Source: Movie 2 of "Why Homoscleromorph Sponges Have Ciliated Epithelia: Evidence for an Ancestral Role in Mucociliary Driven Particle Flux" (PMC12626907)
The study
The authors film cilia on the outer surface of buds of the marine sponge Oscarella sp. and on tissues of other aquatic invertebrates, and compare beat frequency and style of beat to ask what the sponge cilia may do.

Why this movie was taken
It is part of the comparison of beat styles across animals. It joins separate clips of live tissue, with the animal named at the top. The first frame shows the placozoan Trichoplax H2 (scale bar 20 µm); the last shows the lophophore of the brachiopod Terebratalia transversa (scale bar 10 µm). Whether other animals appear in between is not known. White arrows mark a cilium chosen by the authors. Imaging is greyscale light microscopy with a high-speed camera (100 or 500 frames per second; which was used here is not stated), with no fluorescent marker and no treatment described. A clock in seconds is printed at top left; it may restart with each clip.

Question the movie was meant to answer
How does the marked cilium in each animal move over time?

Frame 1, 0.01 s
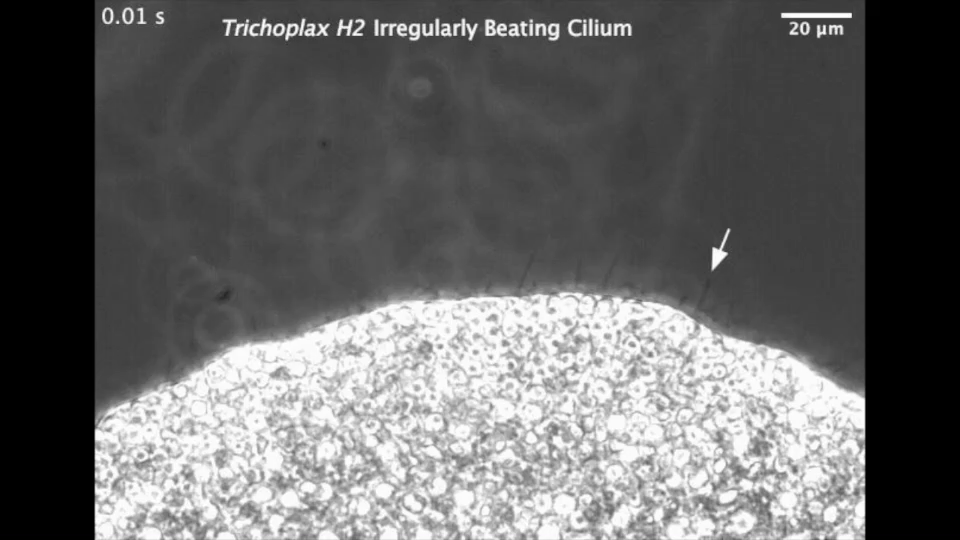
This is the free edge of a living placozoan, Trichoplax H2, a flat animal with no nerves or muscles. From other work, its body is two epithelial sheets enclosing a layer of fibre cells; most epithelial cells carry one motile cilium, which dynein motors bend by sliding microtubule doublets past each other. Cilia on the lower epithelium push against the substrate, so the animal glides without neural control, while the role of those facing open water is less clear. The comparison probes how a single cilium moves: steady repeated strokes would suit sustained pumping of water, whereas irregular ones would probably stir or sample it locally.

At this instant the body margin is smooth and gently bulging, packed with rounded cells and refractile inclusions, with no visible sign of rupture. Sparse single cilia project from the rim, as expected for monociliated cells. The marked cilium stands almost straight, roughly 10 µm of it visible, tilted away from the body. Its neighbours lean by different amounts and show no obvious metachronal wave, which fits independent beating but cannot prove it, since some may lie out of focus. The authors' label calls this beat irregular; one still frame cannot show rhythm or stroke direction, so the coming frames must test that.

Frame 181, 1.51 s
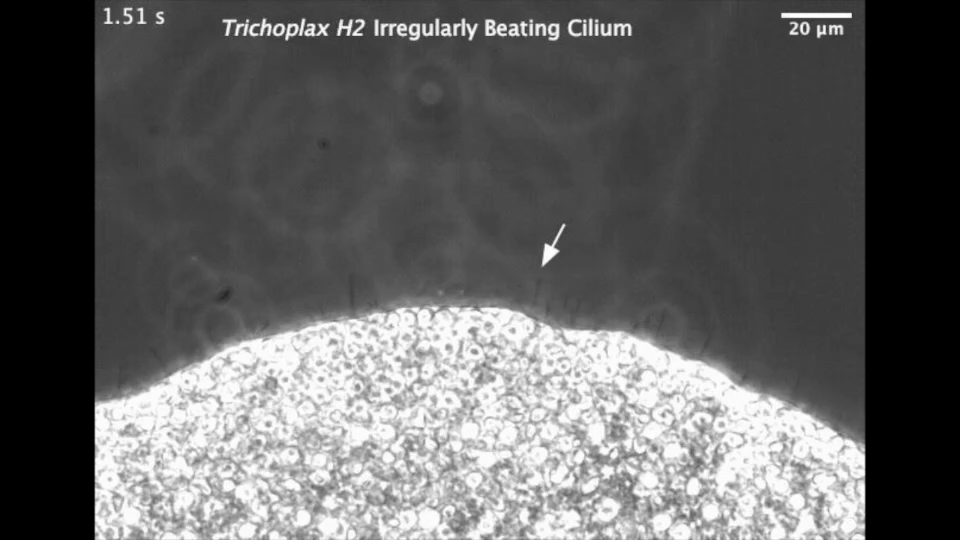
The placozoan glides while its marked cilium makes two separate strokes, each followed by a rest upright. The margin, its shallow notch and the cells beneath travel together by about 43 µm in 1.5 s, close to 30 µm/s, and the body turns by several degrees, while a suspended particle barely drifts, so stage movement is unlikely. The lower-surface cilia, out of view here, probably provide the thrust; in other work each beats continuously while the animal glides (PMC4558020).

The marked cilium rides along beside the notch. It drops toward the epithelium from about 0.12 s, is low at 0.26 s and upright again by 0.46 s, then drops from about 0.72 s and is upright by 1.0 s, where it stays through 1.51 s. On each return it appears first as a short dark dot, as if seen end-on, so the stroke probably swings out of the focal plane. Steady drag from gliding would not produce two strokes of about 0.3 s separated by rests, so intermittent dynein-driven bending is more likely. Neighbouring cilia lean differently, with no evident metachronal wave.

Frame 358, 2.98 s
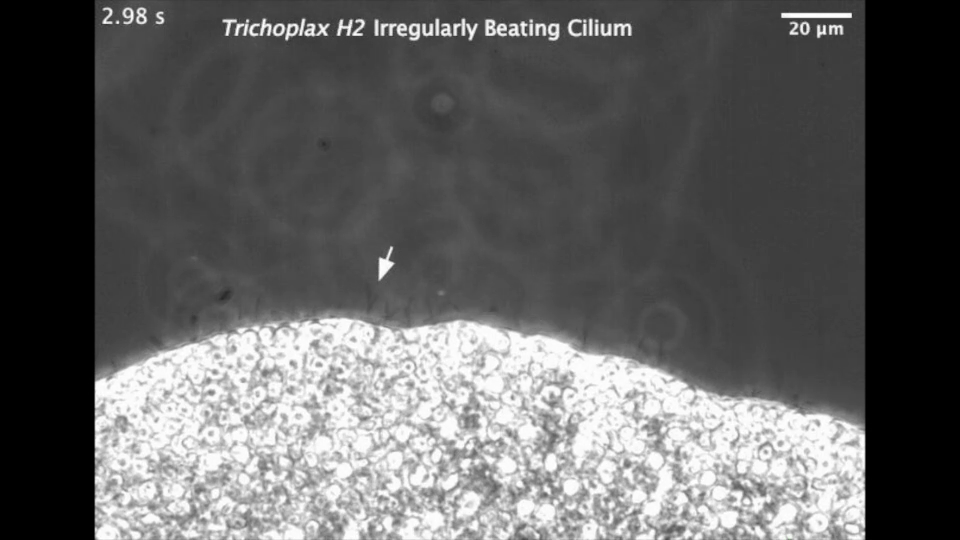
The placozoan keeps gliding at an almost unchanged 28 to 30 µm/s, but its marked cilium strokes only once before a long rest. The notch and the cells under it move on about 43 µm while suspended particles hardly shift, as expected if the lower-surface cilia, still out of view, push steadily. The notch also looks more concave; the body turns only a few degrees more, so local bending of the flexible margin is the likelier cause.

The marked cilium is erect at 1.51 s, drops from about 1.60 s, lies low at 1.66 to 1.71 s and rises as an end-on dot at 1.76 to 1.86 s. It is upright by 1.89 s and only changes tilt slightly through 2.98 s, a rest of more than a second. Strokes therefore began at about 0.12, 0.72 and 1.60 s, with lengthening gaps under steady gliding. That supports intermittent dynein-driven strokes over passive drag, and it fits the authors' "irregular" label, although three strokes are few. Neighbouring cilia around the notch point in different directions, some crossing, which suggests little coordination and probably local stirring rather than sustained pumping.

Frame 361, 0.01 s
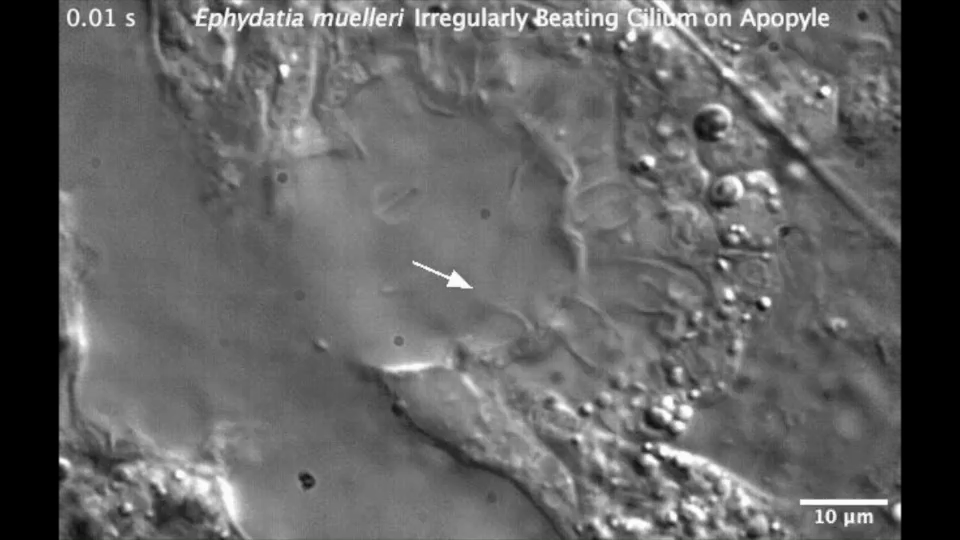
The movie now switches to a different animal, the freshwater sponge *Ephydatia muelleri*, so nothing here continues the placozoan's behaviour. The label places the marked cilium on an apopyle, the exit through which a choanocyte chamber empties into an excurrent canal. From other work, choanocyte flagella drive this flow, and the cells at the chamber exit can carry cilia of their own (PMC3890488).

The marked cilium appears as a gently curved filament, at least 5 µm long, reaching from the rim into the clear opening. That space probably leads into the wider canal beside it. Fainter short filaments also show within the opening, so the marked cilium is probably not alone. Longer wavy filaments deeper in the tissue may be choanocyte flagella or folded cell edges, and the straight rod nearby is probably a spicule.

A few scattered cilia bordering so wide an opening seem poorly placed to drive bulk flow, so they may stir or sense the outflow, or help shed particles. The curve could be active bending or deflection by the current; one frame cannot test the "irregular" label.

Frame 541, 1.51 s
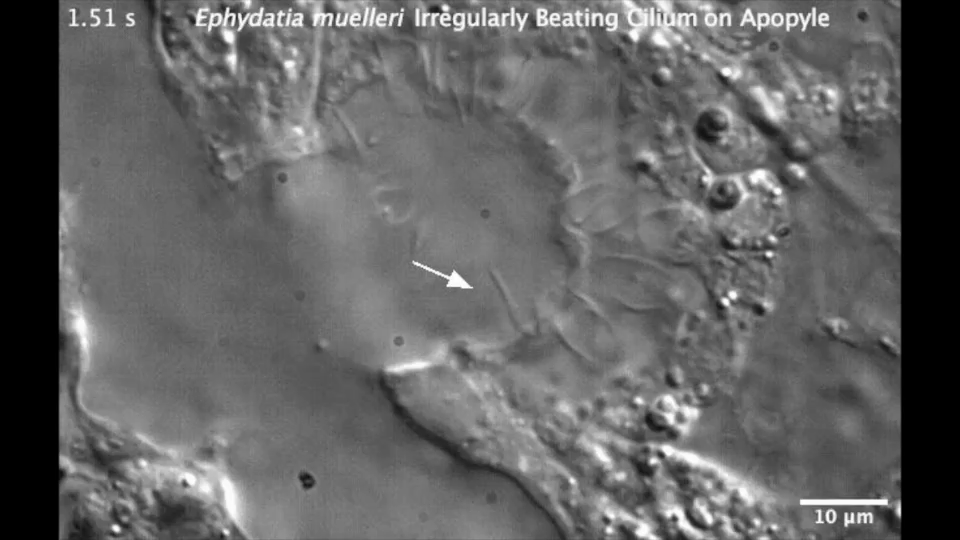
The marked cilium on the sponge's apopyle rests low and curved toward the canal, then makes two brief strokes. It holds nearly one posture until about 0.66 s, swings up until about 0.83 s, and by 0.86 s shows only as a faint low curve. It rises again from about 1.36 s and is nearly straight and raised at 1.51 s, with about 8 to 9 µm visible. Its base stays on the rim, so the shaft itself swings and straightens. Dynein-driven bending is the likely cause, because a steady outflow alone should hold it at one lean.

The focal plane shifts near 0.8 s, so the faintness that follows is not a stroke, but the large changes in angle are too big to come from focus. Two strokes separated by a rest of about 0.5 s fit "irregular" without proving it.

Filaments just inside the rim and around the chamber wall change position within a fraction of a tenth of a second, so they are probably beating choanocyte flagella, far busier than the marked cilium. Other filaments within the opening swing too, sometimes turning end-on as bright dots, so the marked cilium is not alone. The apopyle keeps its general shape, with no visible closure.

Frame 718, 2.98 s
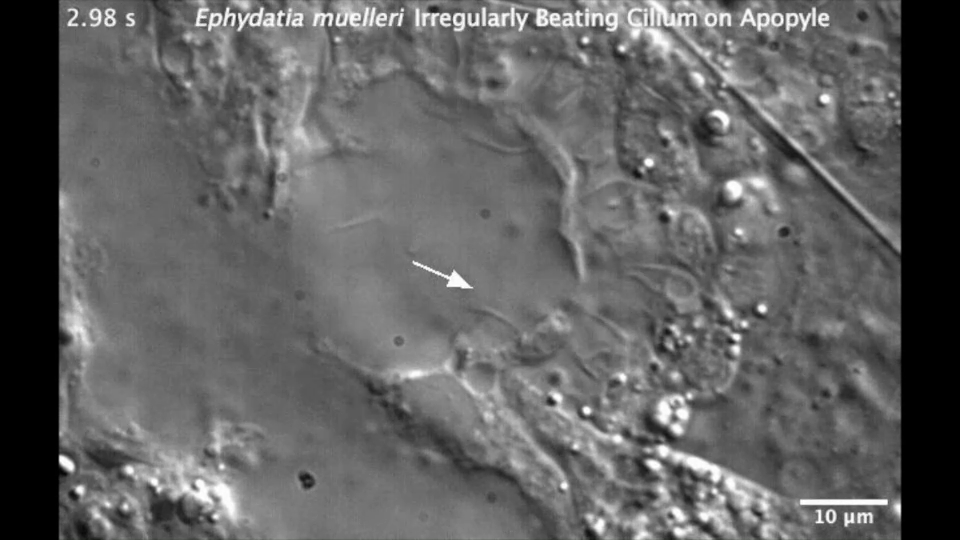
The marked sponge cilium finishes one stroke, rests for about a second and then strokes again, which fits intermittent dynein-driven bending. It is raised at 1.51 s but back in its low arch by 1.56 s, and it holds that arch, curved toward the canal, until about 2.56 s. At 2.61 s it lifts, is lost from 2.66 to 2.76 s, and lies low and gently curved again from about 2.8 to 2.98 s, close to its earliest posture. Strokes thus began at about 0.68, 1.36 and 2.60 s, gaps of roughly 0.7 and 1.25 s, and each lasted only about 0.2 s. Focus shifts again near 1.6 and 2.45 s, but the arch stays traceable through both.

Other filaments swing across the opening on their own schedules, at times in line with the image and at times end-on as bright dots that stay near the same spots. They are therefore more likely cilia or flagella turning through the focal plane than particles carried by the outflow.

The apopyle stays open; its changed edges and granules mainly reflect focus. A cilium that rests most of the time at such a wide exit suits occasional stirring or flow sensing better than pumping, though neither is tested here.

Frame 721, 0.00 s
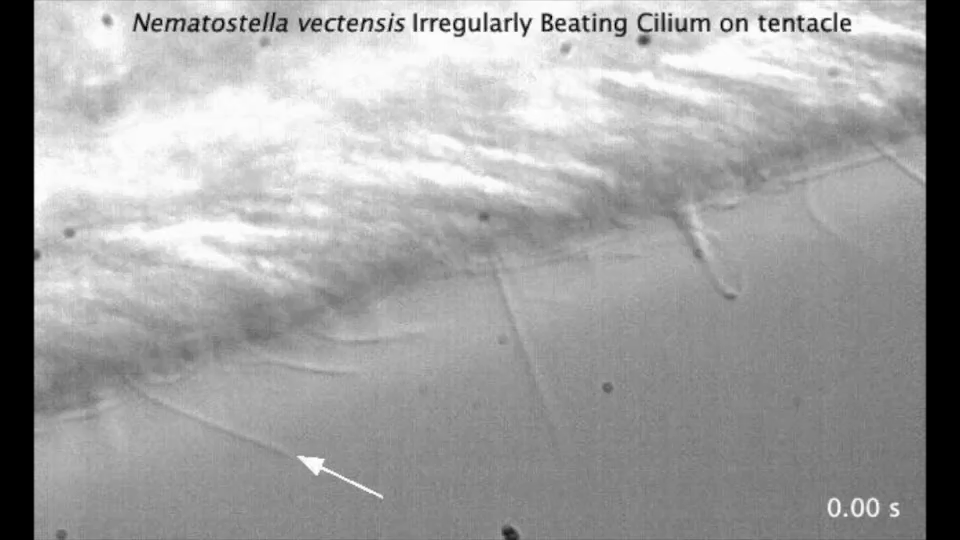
The movie now moves to a third animal, the sea anemone *Nematostella vectensis*, and shows the edge of a tentacle. From other work, its ectodermal cells are typically monociliated and share this epithelium with stinging cells and with hair cells, whose single cilium is ringed by stiff stereovilli (PMC8846589), so a cilium here could move water or mucus, or belong to a sensory apparatus. The elongated streaks inside the edge are probably tall ectodermal cells and packed stinging capsules.

The marked cilium stands out as a long, nearly straight filament tilted along the tentacle. A neighbour projects more steeply, while others lie low and curved near the surface. They lean broadly the same way, which could reflect shared cell polarity or local flow, but their differing angles show no clear metachronal wave.

A much thicker projection ends in a hooked filament. The authors' companion movie of the same tentacle marks both this structure and the steep neighbour as non-motile cilia, so the thick one may be a sensory hair bundle, though its makeup is not shown. Without a scale bar, lengths cannot be given, and one frame cannot test the "irregular" label.

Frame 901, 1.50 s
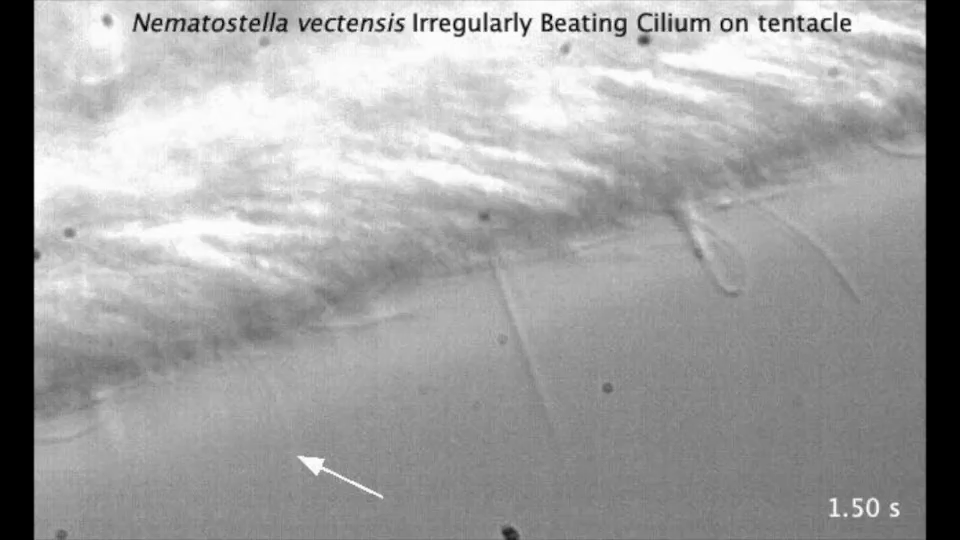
The anemone's marked cilium holds one tilt for long spells and leaves it in two strokes of different size. From about 0.24 s it bends sharply near its base and swings steeper, then straightens and is back near its starting tilt by 0.45 s. It rests there for about 0.9 s. From about 1.36 s it curls at the base again, but this time the whole shaft sweeps past upright, and by 1.50 s it lies low on the opposite side of its base. A sharp basal bend followed by a sweep, after a long still period, is what intermittent dynein-driven bending would produce, and the first stroke looks like an incomplete version of the second.

The steeper neighbour, which the authors' companion movie marks as non-motile, stays straight and holds its angle to within about 2°. Other neighbours change shape separately, favouring individual beating over a shared current.

The thick projection's thin filament loops back toward the epithelium. From about 1.15 to 1.30 s bright spots replace the loop, as if it had tilted out of the focal plane, and it is back by 1.35 s. A neighbouring cilium sweeps close by at about the same time, so the loop was probably pushed passively.

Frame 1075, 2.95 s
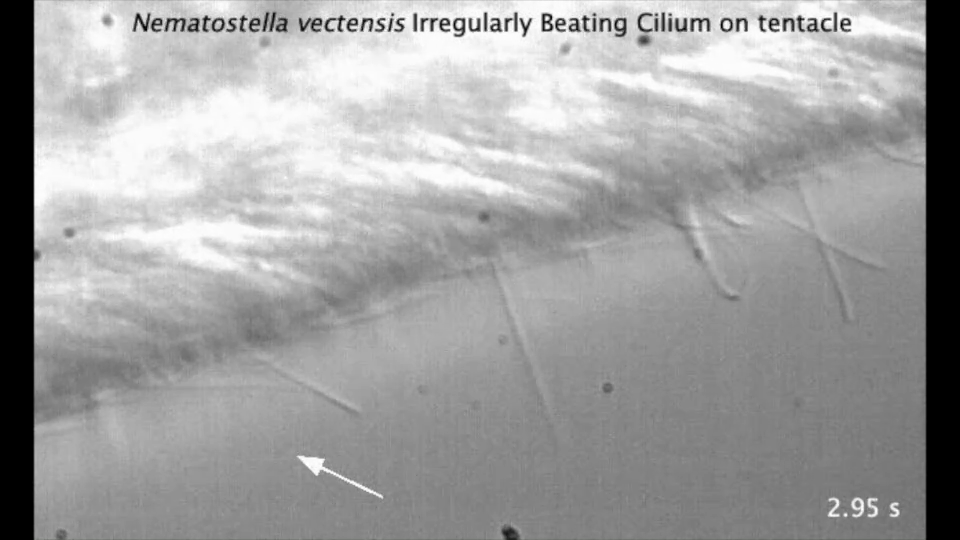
Two neighbouring tentacle cilia follow different schedules, which suggests that each cell times its own dynein-driven strokes. Both lie near the arrow; the longer one is the marked cilium. It completes its full stroke first, sweeping up from the far side of its base as an arched shaft at about 1.60 s, passing upright and settling toward its usual tilt by about 1.9 s. At 2.15 s it bends sharply near its base again, but returns by about 2.27 s without crossing over. Bends thus began at about 0.24, 1.36 and 2.15 s, unequal in spacing and in size. It then sinks slowly, by about 25° over 0.65 s, until it lies faintly along the epithelium at 2.95 s, a drift much slower than any stroke.

The shorter cilium reappears at about 1.55 s, sinks until 2.23 s, then keeps almost the same tilt through 2.95 s. That fits a rest, and a shared current should not move one while holding the other.

Farther along, cilia hook, flatten and finally cross, while the steep straight cilium, marked non-motile by the authors elsewhere, still holds its angle. This uncoordinated activity suits local stirring better than directed pumping, but flow is not measured.

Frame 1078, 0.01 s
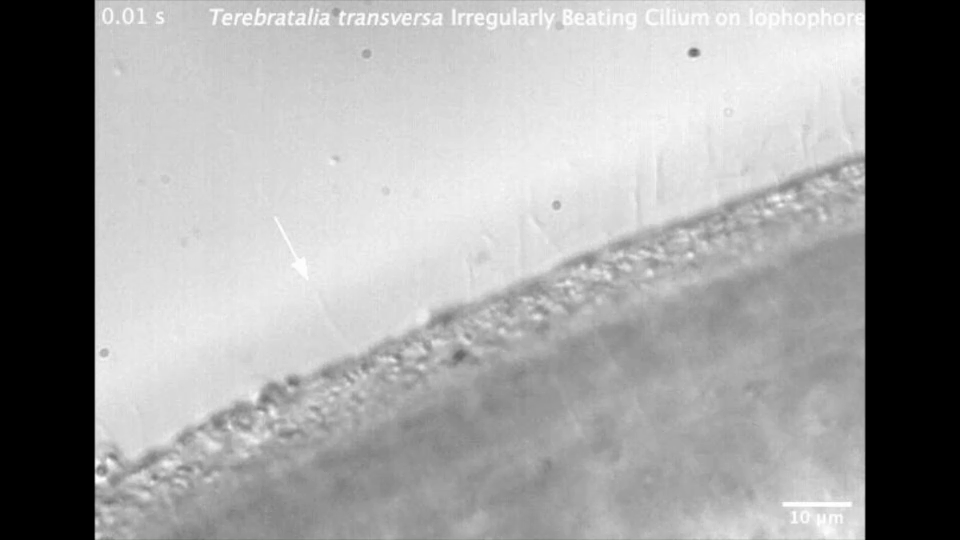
The movie moves to a fourth animal, the brachiopod *Terebratalia transversa*, at the edge of its lophophore, the tentacle-bearing feeding organ. From other work, its tentacle epithelium is largely monociliated: dense lateral bands pump water with metachronal beats, frontal cilia carry food toward the mouth, and other faces bear sparser, partly sensory cilia.

The marked cilium is a faint, gently curved filament, about 10 µm long, leaning away from the granular epithelium. Neighbours farther along the edge stand more steeply, singly or in small groups only a few micrometres apart, with no clear metachronal wave. Shafts this faint are easily missed, and many more may lie out of focus, so the cover seen here cannot tell a pumping band from a face with fewer cilia; the tentacle face is not identified.

This cilium may therefore help pump, or may stir, clean or sense water locally. The different leans could be different beat phases or resting postures; one frame cannot test the "irregular" label.

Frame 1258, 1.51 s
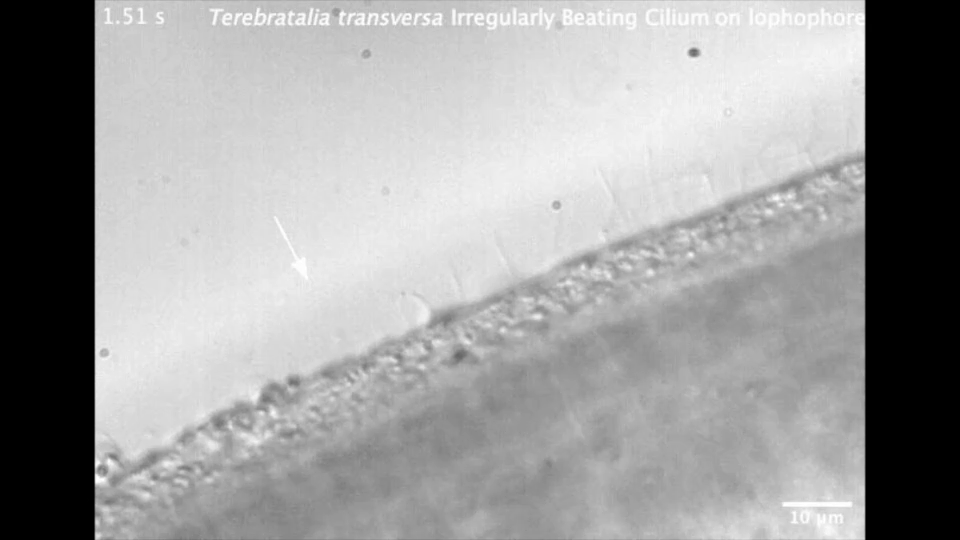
The brachiopod's marked cilium repeats a similar sweep at uneven intervals, which suggests intermittent or variable dynein-driven strokes. At first it leans against the passing flow, then swings through upright in the direction of flow and hooks over by about 0.36 s. Shafts near the arrow are lost around 0.5 s. The upstream lean returns at about 0.58, 0.90 and 1.24 s, and these sweeps are cut short: at about 0.81, 1.16 and 1.51 s only a dark dot remains, as if the shaft were seen end-on while turning out of the focal plane. A second shaft stands beside it near 1.3 s, so some of these sweeps may belong to a neighbour. The first gap is nearly twice the later ones, which fits "irregular", although the later sweeps are about evenly spaced.

A small particle 20 to 26 µm off the stationary tissue drifts steadily along it at about 27 µm/s, so water is moving past. Steady drag should not repeatedly raise and lower the shaft, favouring active bending. Which cilia drive the flow is not shown.

Many closely spaced cilia along the edge stand up and fold over in changing groups, which could reflect local coupling or independent beating.

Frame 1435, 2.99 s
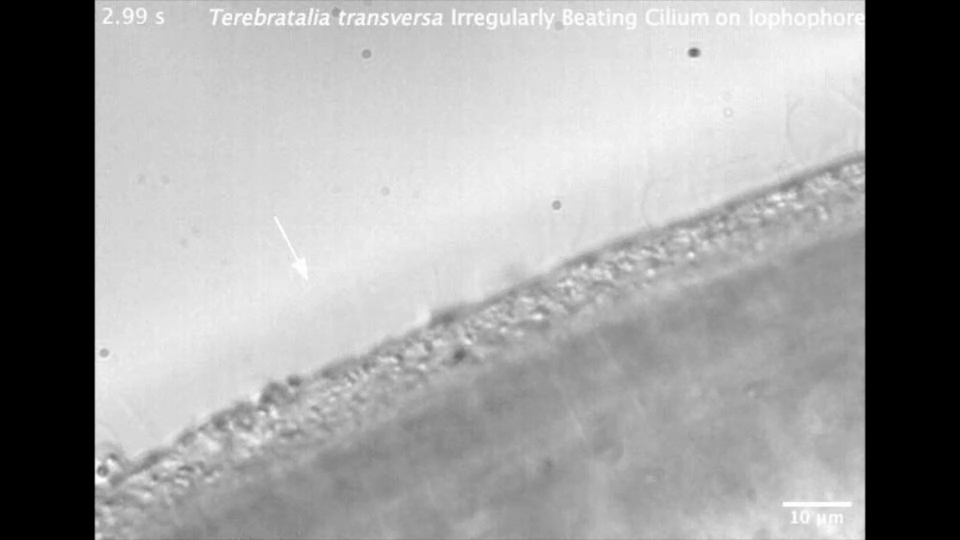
Water inside the brachiopod's ciliary layer moves faster than water beyond it, which suggests that these cilia drive at least part of the flow. A particle passes the marked cilium at about 1.9 s, only 5 to 6 µm off the surface and so within reach of the cilia, at about 60 µm/s, twice the drift seen 20 µm out. Drag from a distant current alone should make it slower there. It then sinks toward the epithelium, slows below about 25 µm/s by 2.4 s and nearly stops 1.5 to 2 µm above the surface, held by drag near the wall or perhaps by mucus.

The marked cilium remains intermittent. It leans briefly at about 1.55 s, is then hard to follow while the particle passes, flickers at 2.13 and 2.19 s, and cannot be traced from about 2.21 to 2.46 s. It leans upstream again from 2.5 s, a second shaft joins it at about 2.63 s, and one of the two swings upright until 2.91 s. The gaps are uneven, which fits "irregular", though out-of-plane phases could lengthen them.

Neighbours farther along alternate several times between standing up and folding almost flat against the epithelium, for example flat at 2.16 and 2.46 s but upright at 2.23 and 2.44 s. Several fold together, suggesting local coupling, though no travelling wave can be followed.

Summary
Motile cilia bend when dynein motors slide microtubule doublets, and each cell can time its own strokes. The movie shows this in four animals for about 3 s each, and in each the marked cilium strokes at uneven intervals with rests or losses from view between. Trichoplax glides steadily at about 30 µm/s, probably on unseen lower-surface cilia, while its marked cilium strokes from about 0.12, 0.72 and 1.60 s and then stays upright for over a second. On the Ephydatia apopyle, which stays open, a rim cilium rests in a low arch and lifts briefly at about 0.68, 1.36 and 2.60 s, while probable choanocyte flagella around it beat far faster. On the Nematostella tentacle, the marked cilium bends partly at 0.24 s, makes a full sweep from 1.36 to 1.9 s, bends partly again at 2.15 s and then sinks slowly. On the Terebratalia lophophore, it sweeps with the passing flow, disappears and returns. In the first three animals such sparse activity probably stirs or samples water locally; in Terebratalia the ciliary layer probably also moves water. Function is not tested here.

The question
The movie answers this well for three animals. Each marked cilium swings, bends and straightens from a fixed base and rests between strokes. Gaps between stroke onsets are about 0.6, 0.9 and more than 1.3 s in Trichoplax, 0.7 and 1.25 s in Ephydatia, and 1.1 and 0.8 s in Nematostella, where the strokes also differ in size. Ephydatia needs care because focus shifts near 0.8, 1.6 and 2.45 s, but the changes in angle are too large to be focus. Terebratalia is weakest: upstream leans return at 0.58, 0.90 and 1.24 s, almost evenly, before longer gaps, and a second shaft stands nearby. All four fit the authors' "irregular" label, but each animal gives only a few strokes, and movement out of the focal plane hides part of most.

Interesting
First, a steep, straight cilium on the anemone tentacle holds its angle to within about 2° for 3 s while neighbours move, and the authors' companion movie marks it as non-motile. I am confident of the stillness but unsure whether it lacks dynein arms, is sensory or is resting; electron microscopy and calcium imaging during gentle deflection could decide.

Second, the same tentacle carries a thick projection with a thin looping filament, also marked non-motile there. It may be a hair bundle, in which stereovilli surround one cilium (PMC8846589). My confidence is moderate; actin and tubulin staining would test it.

Third, a particle 5 to 6 µm from the Terebratalia surface moves at about 60 µm/s, twice as fast as one 20 µm out, then nearly stops against the epithelium. This suggests that the cilia drive the flow, but it rests on one particle of each kind, seen at different times; particle tracking before and after stopping the cilia would help.

